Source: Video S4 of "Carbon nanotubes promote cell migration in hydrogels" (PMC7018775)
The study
The authors make glycol-chitosan hydrogels containing 0, 250, 500 or 750 µg/ml carboxylated multiwalled carbon nanotubes (CNTs), and test whether CNT concentration affects recruitment, migration and adhesion of immortalized human vocal fold fibroblasts.

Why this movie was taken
It is the 750 µg/ml sample of the recruitment assay; the other videos show the other concentrations. A cell-free, semispherical hydrogel droplet was set in a slide well, covered with a suspension of fibroblasts and incubated for 24 h before confocal time-lapse imaging at the droplet's edge. Orange is Vybrant DiI, which labels the cells; the hydrogel itself is not labelled. Single panel with a grid; scale bar 100 µm. The printed clock runs from 0 to about 13.5 h, with about 29 distinct frames, so roughly half an hour apart. The paper's related figure has the hydrogel on the left; the movie does not label which side is hydrogel, so this is not certain here. A time colour bar is printed at lower right.

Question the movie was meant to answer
How do fibroblasts around a CNT750 droplet move relative to the hydrogel over time, if at all?

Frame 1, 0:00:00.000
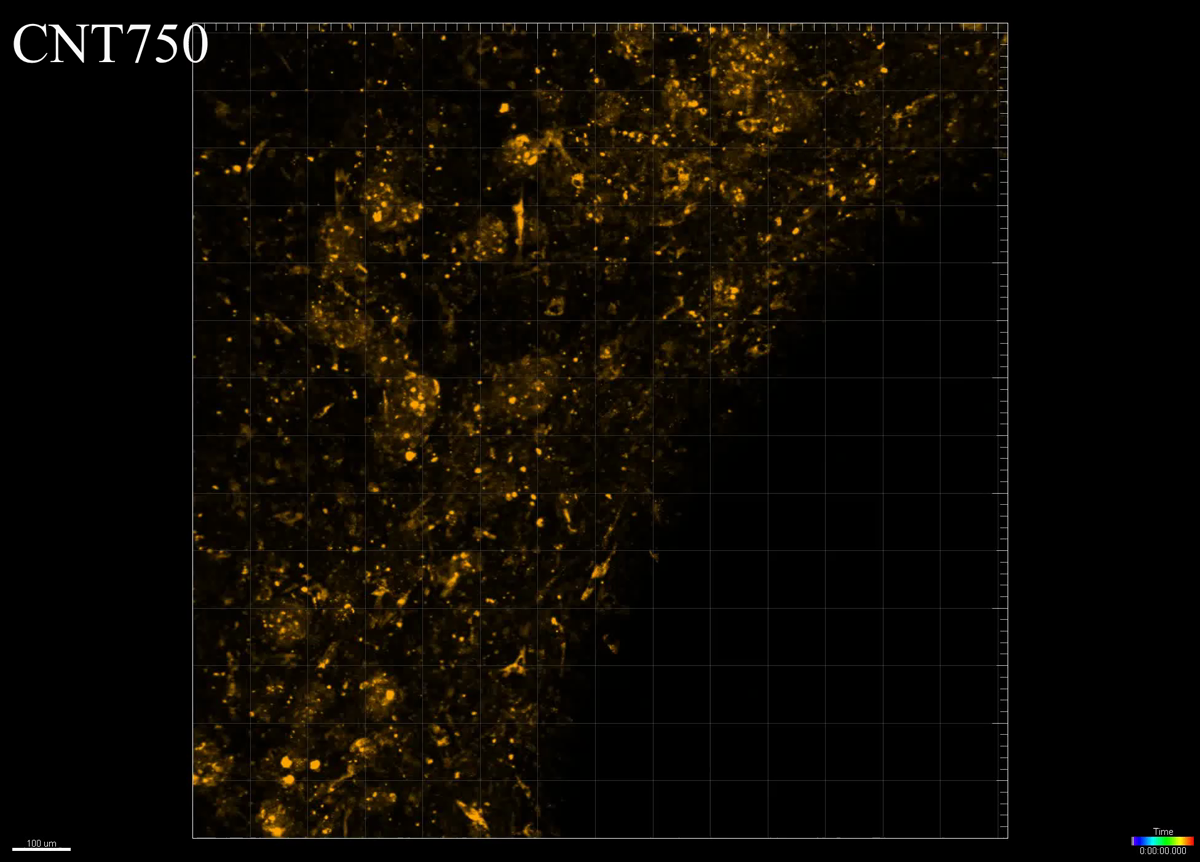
This system pairs immortalized human vocal fold fibroblasts with a droplet of glycol-chitosan gel loaded with 750 µg/ml carboxylated nanotubes. Fibroblasts crawl by extending actin-driven protrusions, gripping the substrate through integrins and pulling up the rear. Nanotubes could alter this by adsorbing adhesive proteins or changing the gel's stiffness and porosity, and the movie asks whether cells then move toward, into or away from it.

After 24 h together, the fibroblasts are already dense on one side of a sharp, curved border, beyond which almost no DiI-labelled membrane appears. The cell-free region bulges toward the cells along an arc of roughly 2 mm radius, as the edge of a droplet would. The same bulge appears in the companion recordings, and in two of them it lies on the side where the related figure puts the gel. The empty region is therefore probably the unentered droplet, although the gel is unlabelled and cannot be seen directly.

Some cells are attached and polarized: spindles roughly 100 µm long and a few branched cells lie among the population and near the border. Others are compact and rounded, so either weakly attached, dividing or dying. Hazy patches about 100 µm wide, studded with bright dots, are probably clusters or broadly spread cells with dye in endocytic vesicles; many isolated specks may be shed membrane or debris. Movement cannot yet be judged.

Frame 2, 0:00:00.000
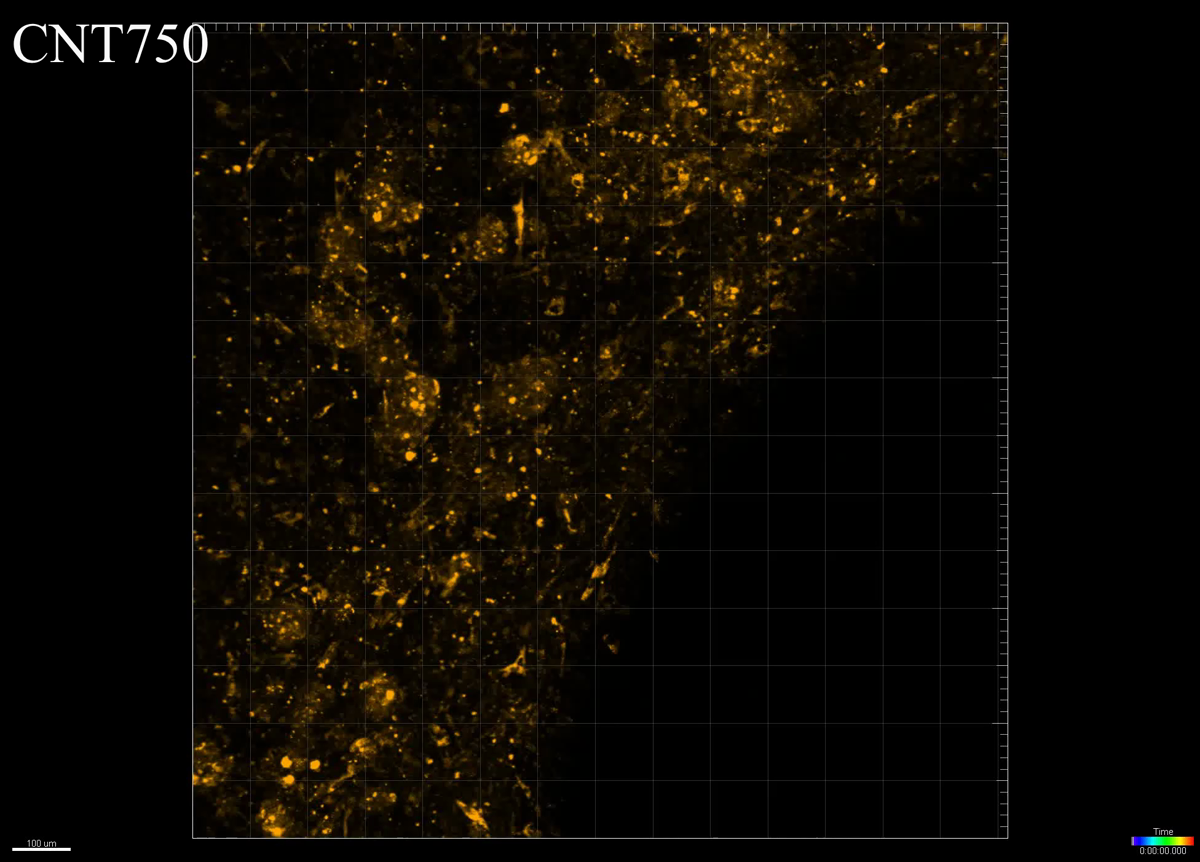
The fibroblasts have had no time to act: the clock still reads zero, so this is the same moment of the culture shown again. Every spindle, rounded cell and hazy cluster keeps its shape and place, and the border of the populated region is where it was. This stillness therefore says nothing about whether the cells are motile, firmly attached or held back by the nanotube-loaded gel.

The frame does serve as the starting point for judging recruitment. The most useful cells to follow are the elongated ones beside the border, because their long axes suggest they are attached and polarized, although shape alone does not show which end leads. If they migrate, they should shift relative to their neighbours over the coming half-hour steps, whereas drift or swelling of the gel would carry neighbouring cells and debris along together.

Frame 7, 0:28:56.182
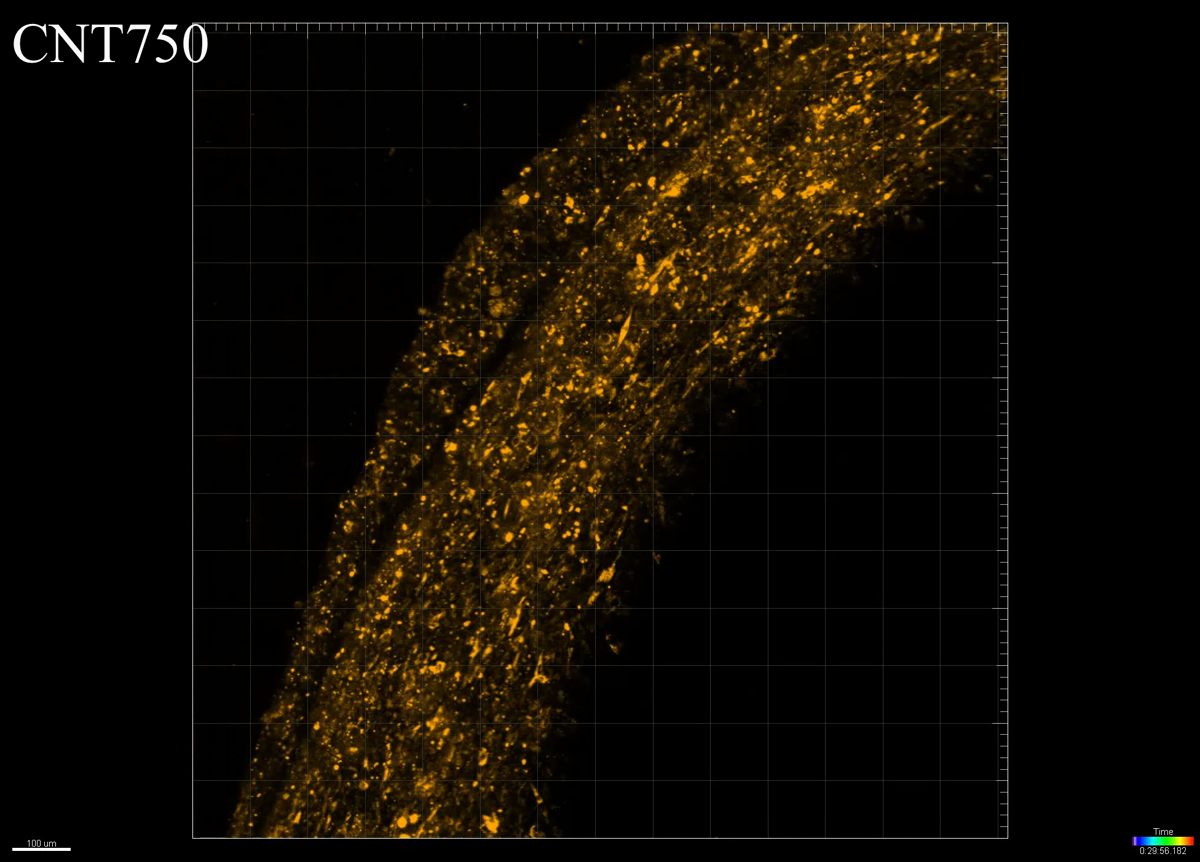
The fibroblast population has collapsed as a connected sheet toward the cell-free border within about half an hour. A dense band roughly 450–550 µm wide remains, with a sharp outer edge and almost no cells behind it. A cell at the border shifted only about 13 µm, while cells farther away moved more: one spindle travelled about 260 µm, keeping roughly its place beside a bright hazy cluster, which supports the match. That is at least 8 µm/min, well beyond typical fibroblast crawling of up to about 1 µm/min, so this is not individual chemotaxis.

The layer was probably pre-stressed, lost its grip on the outer side and recoiled toward its anchored margin. In other work, dense fibroblast sheets peel in 5–25 minutes, can be set off by shaking or a medium change, leave few cells behind, and still shrink when Rho kinase or actin remodelling is blocked (PMC13274700), so fresh actomyosin contraction need not drive this. The dark, crease-like strip along the band and the many elongated cells lying along it fit folding and compression.

The companion recordings, including the nanotube-free gel, retract in this same first interval. Nanotubes are therefore not required, and a shared disturbance at the start is a plausible trigger. Peeling of gel carrying the cells could look similar, so this is not yet evidence of recruitment.

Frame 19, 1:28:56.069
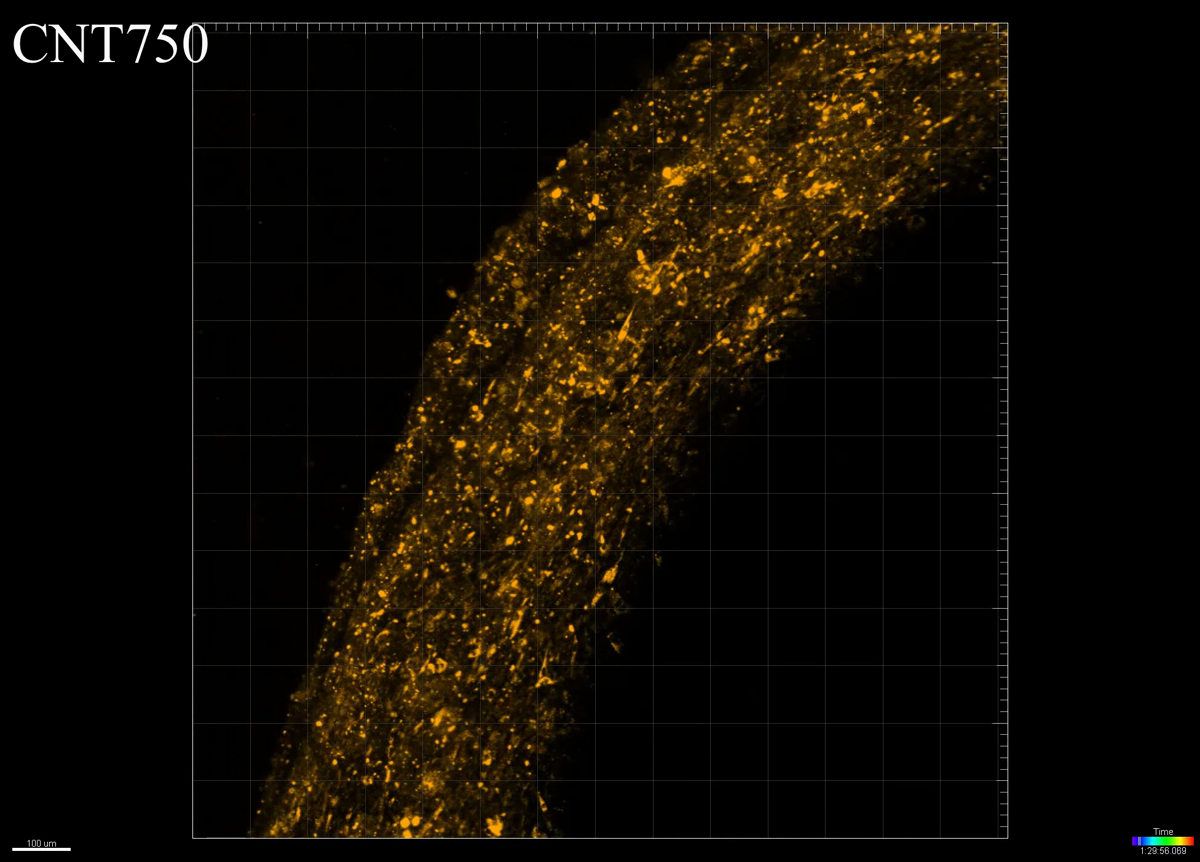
The outer strip of the fibroblast layer keeps folding in toward the main band, now more than tenfold slower than the collapse. Its cells moved 50–55 µm in this hour, close to 1 µm/min, with the larger share in the first half hour. Only part of this was inward: the margin advanced about 38 µm, a steady 0.6 µm/min, while the strip also slid about 40 µm along the band toward its upper end. Movement is nearly uniform across the strip and then drops sharply at the crease, and a spindle in the main band shifted less than 5 µm. The strip therefore behaves as one block sliding onto a better-held layer, rather than the whole band being squeezed evenly.

Such a speed alone could be crawling, but neighbouring outer cells move together and keep their arrangement. They are probably carried by shared tension through their contacts or a common matrix. The crease narrows as the strip closes on the main band, supporting folding. Gel shrinkage could produce the same pattern. Cells near the inner border moved only about 5–8 µm, toward the empty region, without clear entry, so recruitment remains unshown.

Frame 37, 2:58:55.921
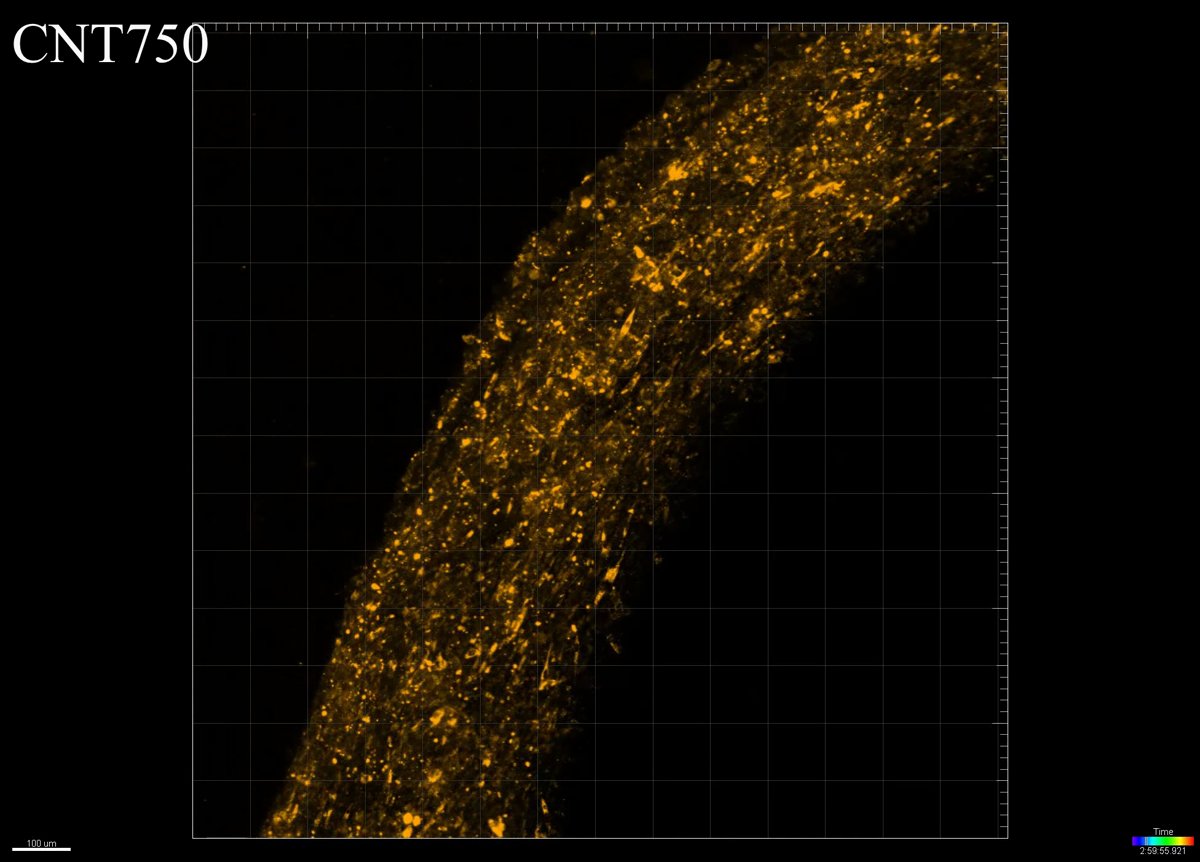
The outer strip of the fibroblast layer goes on closing over the band at the same inward pace as before. Its upper and middle margin advanced about 50 µm in 1.5 h, still 0.6 µm/min, in even half-hour steps; in the upper part the slide along the band has slowed. The lower end behaves differently: its margin stopped advancing at about 2.5 h. The mid-band spindle shifted only about 6 µm and the inner-border cells hardly at all. Just behind the crease, cells crept some 5 µm outward to meet the strip, and the crease there has largely closed.

That steadiness argues against a recoil simply dying away and leans toward sustained pull, perhaps by actomyosin working against a viscous matrix, although creep or shrinkage of the unlabelled gel still fits. The outer cells leave almost none of their number behind, so they probably hold to each other or to a shared matrix more firmly than to the surface beneath. No cell visibly enters the empty inner region, so recruitment remains unshown.

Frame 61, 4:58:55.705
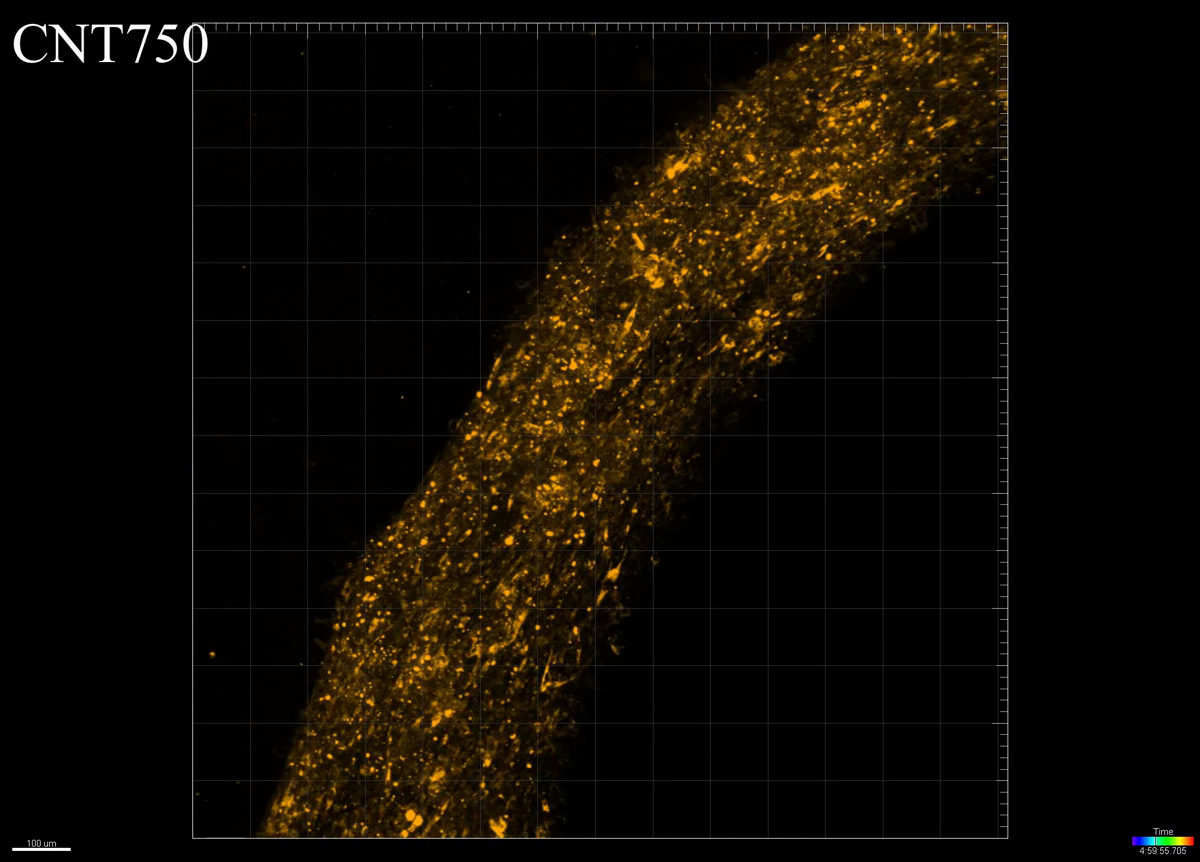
The fibroblast layer finishes drawing in during this interval, and its lower part begins to spread back. The upper and middle outer margin advanced another 55 µm or so, keeping to about 0.6 µm/min until 4–4.5 h, and then stopped. Farther down, the margin halted by about 4 h and has since moved outward by some 5 µm, and at the lowest end by 5–10 µm, leaving an inward bend between the stretches. The closing strip had probably reached the better-anchored layer, so its pull now meets firmer resistance.

One spindle that lay well inside the margin shifted only about 10 µm, yet now sits at the edge because the cells outside it have closed in. The outer strip therefore probably rolled over, or piled onto, the layer beneath. Actomyosin tension fits, but gel shrinkage still could have driven it.

Outside the band, an isolated bright body appeared at the edge of the field at about 3.5 h and made most of its move, about 40 µm, in the last half hour. That suits a lone cell or loosely attached debris; specks nearby stayed fixed, so the field itself did not drift. At the inner border a triangular cell lengthened a process from about 45 to at least 60 µm, so cells there are actively protruding, but none clearly enters the empty region.

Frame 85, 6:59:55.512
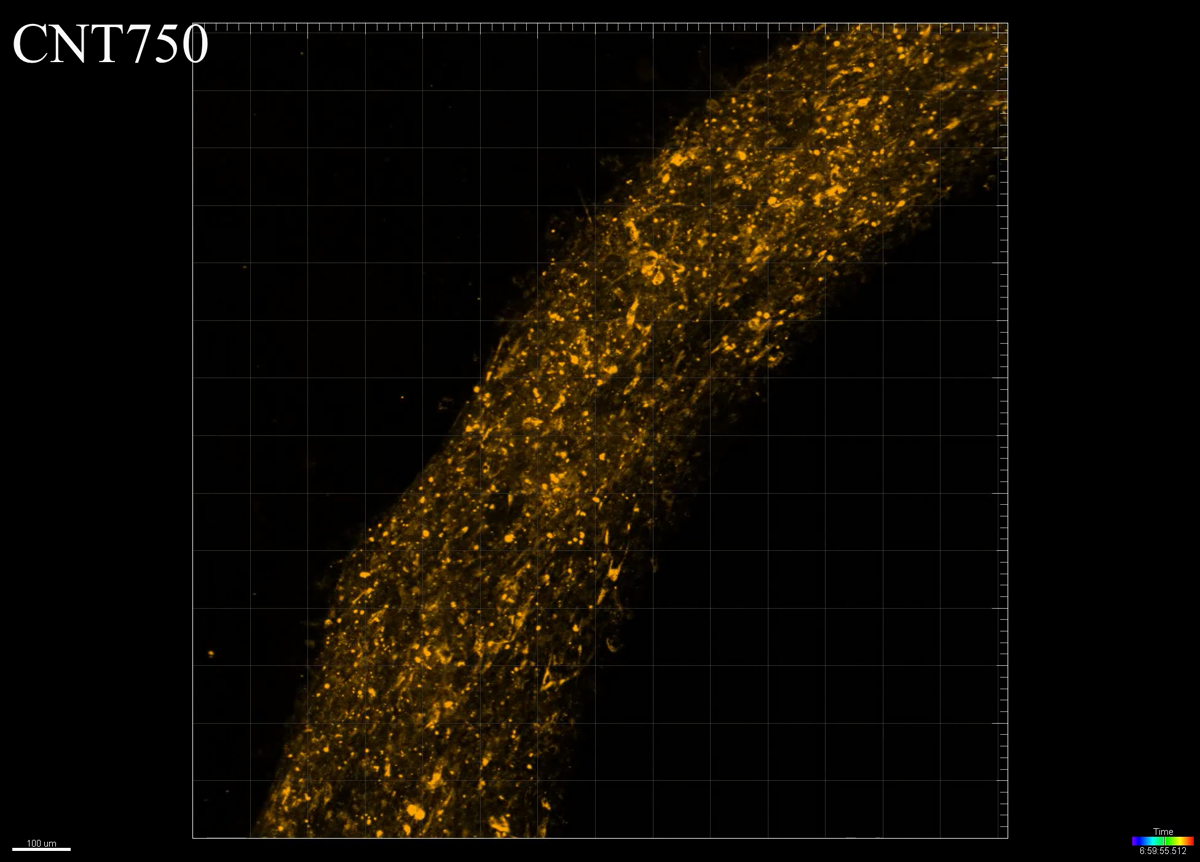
The fibroblast layer now spreads slowly back into the space it vacated. Its outer margin moved outward by roughly 5–15 µm over these two hours, and the cells just inside it shifted outward by about 7–13 µm, with the shift fading to nothing toward the inner border. That gradient means the outer half of the band is re-extending, not that the whole field drifts. Renewed adhesion and crawling at the free edge probably now outweigh the contractile pull.

The margin, smooth before, has become fringed: faintly labelled bodies sit just beyond it, and thin processes at the upper margin lengthen to 50 µm or more. They persist and grow, fitting actin-driven protrusion and early crawling outward, although trailing membrane or matrix fibres left by retraction could look similar. Inside, a slender spindle thickens and gains a side branch, so individual cells are still remodelling.

At the inner border the triangular cell extends its process further, to about 110 µm, obliquely toward the border. Cells there otherwise hold their places, without clear entry. The isolated body outside hardly moved.

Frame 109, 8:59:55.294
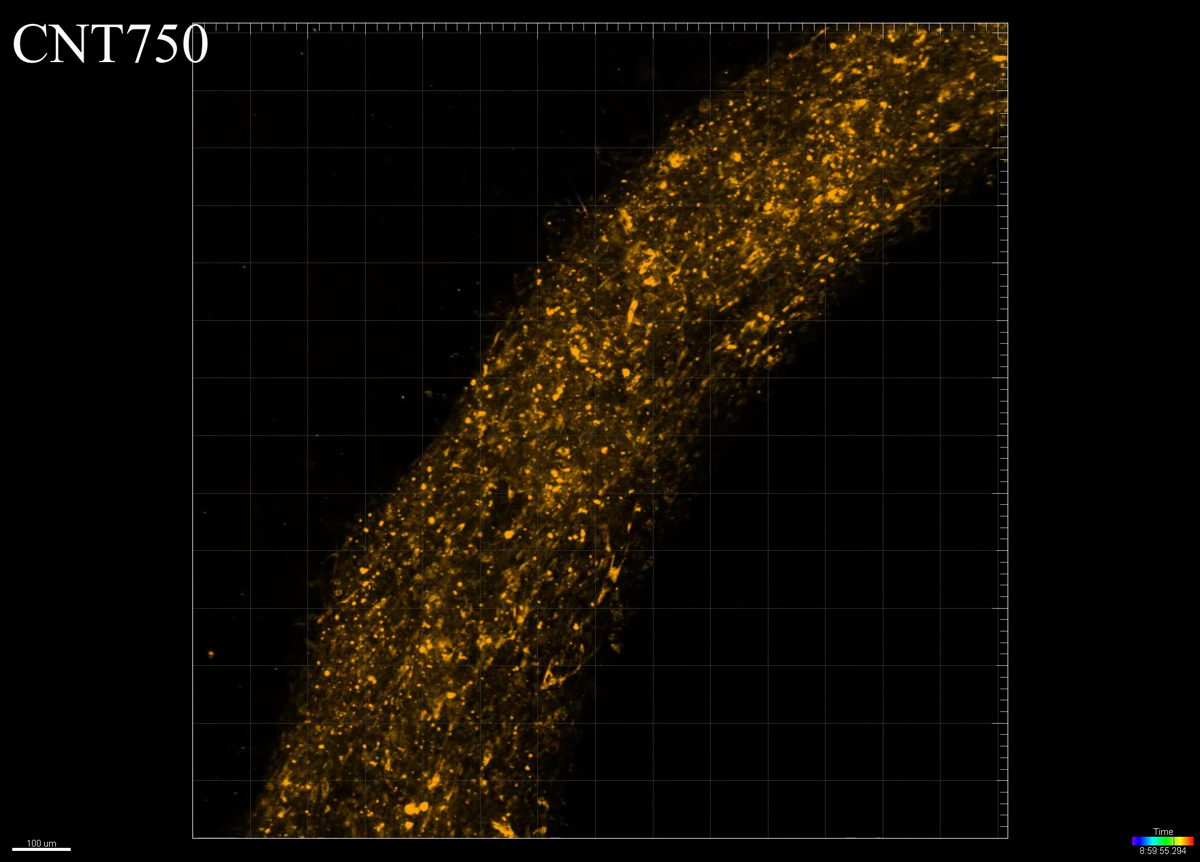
The fibroblast layer keeps spreading outward, and a few separate bodies move ahead of it. Over these two hours the outer margin gained roughly 10–20 µm, most in its lower-middle stretch, and cells just inside it moved outward by about 7–15 µm while those at the inner border stayed. The band has widened by some 10–20 µm, so outward crawling or relaxation now exceeds the inward pull.

One faintly labelled, ring-outlined body beyond the middle margin moved roughly 25 µm away from it, and another farther up moved about 35 µm in successive outward steps, close to 0.3 µm/min. The isolated body farther out and small specks around it stayed put, so bulk drift is unlikely. Slow crawling by individual cells, carrying dye-filled vesicles, fits best, though debris remains possible.

Inside, the branched spindle has become a straighter rod, showing continued shape change without much net travel. Cells along the inner border hold their places, the long process of the triangular cell included, with no clear entry into the empty region. The outward spreading leads away from that region, so it is not recruitment into it.

